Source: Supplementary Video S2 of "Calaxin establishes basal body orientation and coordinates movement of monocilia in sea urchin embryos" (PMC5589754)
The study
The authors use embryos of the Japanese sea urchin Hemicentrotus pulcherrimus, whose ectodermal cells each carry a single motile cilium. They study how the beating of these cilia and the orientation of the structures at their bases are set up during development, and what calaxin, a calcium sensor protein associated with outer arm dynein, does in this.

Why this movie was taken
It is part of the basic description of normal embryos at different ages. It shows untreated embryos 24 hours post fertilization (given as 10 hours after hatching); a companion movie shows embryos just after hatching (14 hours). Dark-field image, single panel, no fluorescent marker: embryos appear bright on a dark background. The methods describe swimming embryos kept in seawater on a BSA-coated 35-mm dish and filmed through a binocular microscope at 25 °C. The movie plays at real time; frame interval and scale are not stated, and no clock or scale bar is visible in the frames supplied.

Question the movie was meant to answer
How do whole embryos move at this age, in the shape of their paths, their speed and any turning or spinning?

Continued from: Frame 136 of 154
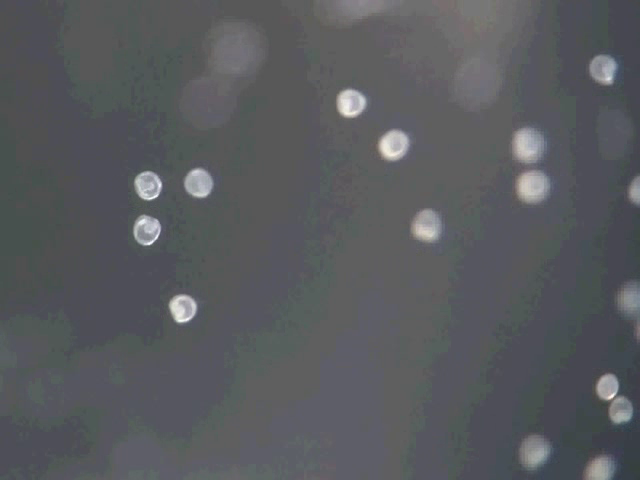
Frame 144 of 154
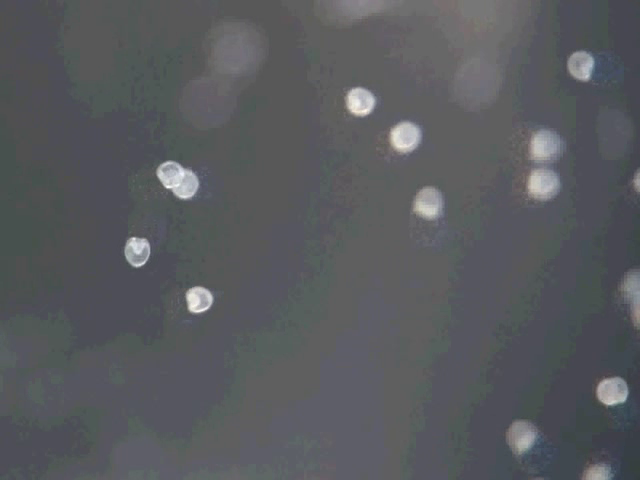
The cilia keep driving the two fast swimmers at about 0.8 of a body diameter over these eight frames, and one of them now gives the clearest view yet of the body axis. Its curled mass resolves into a nearly symmetric V, indenting the trailing wall and pointing along the swimming axis into the blastocoel. Continuity with a notched rear wall strongly favours an invaginating vegetal plate over loose mesenchyme, so this embryo is probably an early gastrula swimming animal pole first. The V closely resembles the wedge this embryo showed near frames 88–92. Loss and return of the same profile after about 55 frames fits one full roll about the swimming axis. Its heading bends by about 15° meanwhile, part of a gentle weave of similar length.

The other fast embryo loses its inner hook to a pale central patch as it crosses the grey embryo, which advances about 0.45 diameter the opposite way. Both outlines show through the overlap, so depth separation is likely. The lower-right pair likewise merges into almost one outline, too deeply for a collision at one level.

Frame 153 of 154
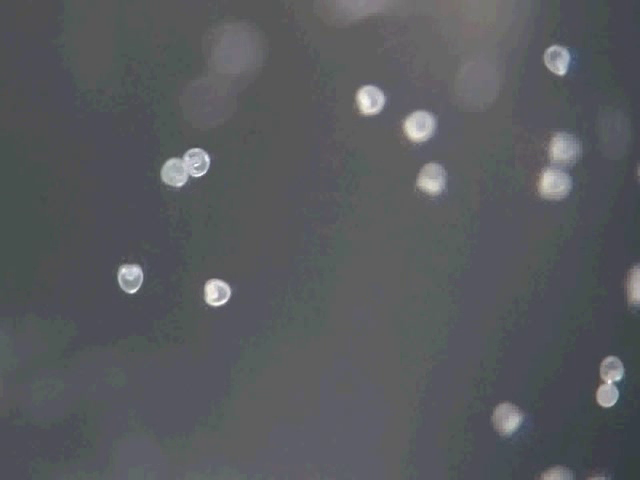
The cilia carry the overlapping swimmers cleanly through each other's outlines, confirming that they cross at different depths. The fast embryo of the upper group gains about 0.9 body diameter and its grey neighbour about half the opposite way, with no rebound. The grey one is again on the limb that links one loop to the next. As it clears, the fast embryo's pale centre resolves again into a bright curl, probably as it rolls.

The early gastrula also gains about 0.9 diameter. Its V first shows a bright inner tip, then shortens to a small mass under a flat rear wall, so the vegetal pole still trails. Near the upper right, an embryo tapers to a bright point on its trailing flank, and the lower-right pair separates nearly edge to edge.

The ectoderm at this age therefore produces steady forward swimming, probably animal pole first, at speeds that differ between embryos. Most paths weave gently about a straight or slightly bent line, and the grey embryo has traced three small loops in one sense. Both fit helical swimming with continuous spin, seen from the side in most embryos and nearly end-on in the grey one. No stop or reversal of beat is visible.

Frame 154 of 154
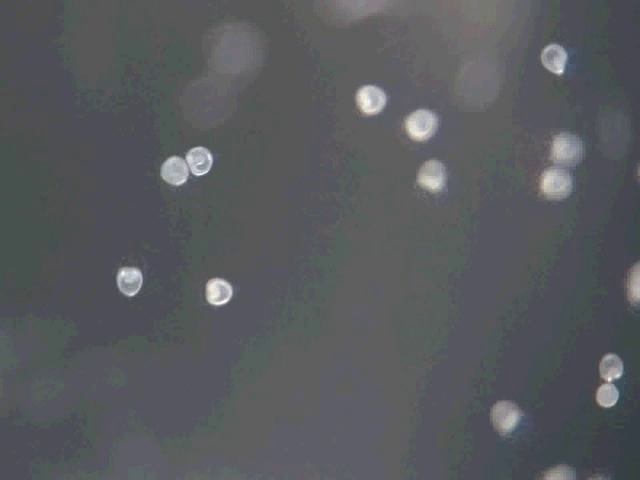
The ectodermal cilia keep up the same thrust over this single frame, and nothing new happens. The fast embryo of the upper group moves on by about a tenth of a body diameter, in keeping with its earlier pace. Its outline now only touches that of the grey neighbour, so the crossing is all but complete. The curl inside it barely changes, as expected if rolling takes many frames to turn the vegetal mass in or out of profile.

The early gastrula advances about a tenth of a diameter with its flat vegetal wall behind, and the lower-left embryo still trails its wedge. The tapered embryo near the upper right moves away from its bright point, which fits a trailing vegetal end.

The movie therefore ends with thrust steady in each ectoderm. Animal-pole-first swimming is well supported. Spin is now probable: the lower-left embryo's wedge and the early gastrula's V came back after about 55 frames, and the grey embryo looped three times. Its handedness is not shown, because a side or end-on view does not tell which face is nearer.

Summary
Each embryo's single-ciliated ectodermal cells together produced steady thrust. In frames 1–12 neighbours already moved in different directions, so a shared current cannot explain their motion. Through frame 154 none visibly stopped or reversed its beat. The fastest embryos advanced about 0.1 body diameter per frame and slow ones 0.03–0.05. Most paths wove gently about a straight or slightly bent line, by 0.1–0.15 diameter to either side. The evenly grey embryo instead traced three small loops, always turning the same way, one every 45–50 frames. Overlapping embryos passed at different depths (56–71, 106–122, 144–154). In one edge-to-edge pass (78–92) the slower embryo swerved by 20–25° and then recovered its heading. Clear swimmers trailed a bright mass, probably the vegetal plate, mesenchyme or early archenteron, and two showed a faint leading streak, probably the apical tuft. In one, the mass indented the rear wall as a V at 144, so that embryo was probably an early gastrula. This fits animal-pole-first swimming with effective strokes directed broadly toward the vegetal pole.

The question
The movie answers most of it. Path shape is clear: continuous forward swimming along gently weaving, nearly straight courses, or, in the grey embryo, small loops. Both are expected of one helical path, seen from the side or nearly along its axis. Relative speed is also clear, varying about three-fold, but absolute speed needs a scale and frame interval. Spinning is probable. In the lower-left embryo the trailing wedge returned to the same view about every 55 frames, with a mirror-image view halfway, and its heading wove with nearly the same period. The early gastrula's V repeated after about 55 frames (88–144). Side-to-side rocking could give mirrored views but not the grey embryo's closed loops. In simulated ciliated swimmers, a chiral beat pattern gives spin and thin helical paths [PMC8187229]; tilted strokes here could do the same, though the movie does not show them. Handedness is unknown. The movie shows neither individual cilia nor calaxin, so it cannot test calaxin's role.

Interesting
First, one embryo trailing its mass in profile moved at about half the fast pace throughout (frames 1–154), so steep swimming is unlikely to explain it; weaker beating, poorer ciliary alignment or drag near the dish could contribute. Its internal view recurred only about every 85 frames, so it probably also rolled more slowly. It and the lower-left embryo each went about four diameters per cycle, so speed and spin may scale together, as they would if stroke tilt is similar and beat strength differs. I am moderately confident. Tracking in three dimensions, then imaging cilia and basal-body orientation in the same embryos, would test this.

Second, the grey embryo netted under three diameters in 153 frames although it never stopped. Its axis may point steeply toward or away from the viewer, perhaps while it presses against a surface, which would keep it in focus and hide its vegetal mass. I am fairly sure of the loops, less of the cause. Filming from the side would settle it.

Third, the slower embryo's brief swerve (78–92) came as the other passed within touching distance. Contact or the flow driven by the passing cilia could have turned it, and its recovery suggests that stroke direction was not reset. Confidence is moderate, since only one such pass was seen. Repeated close passes with particles marking the flow would test it.

Fourth, the probable early gastrula kept its pace while its vegetal wall was indented (144–154), so ciliary thrust may tolerate this reshaping. I am fairly sure of the indentation, less of the stage. Tracking embryos through gastrulation while measuring beat direction would test it.

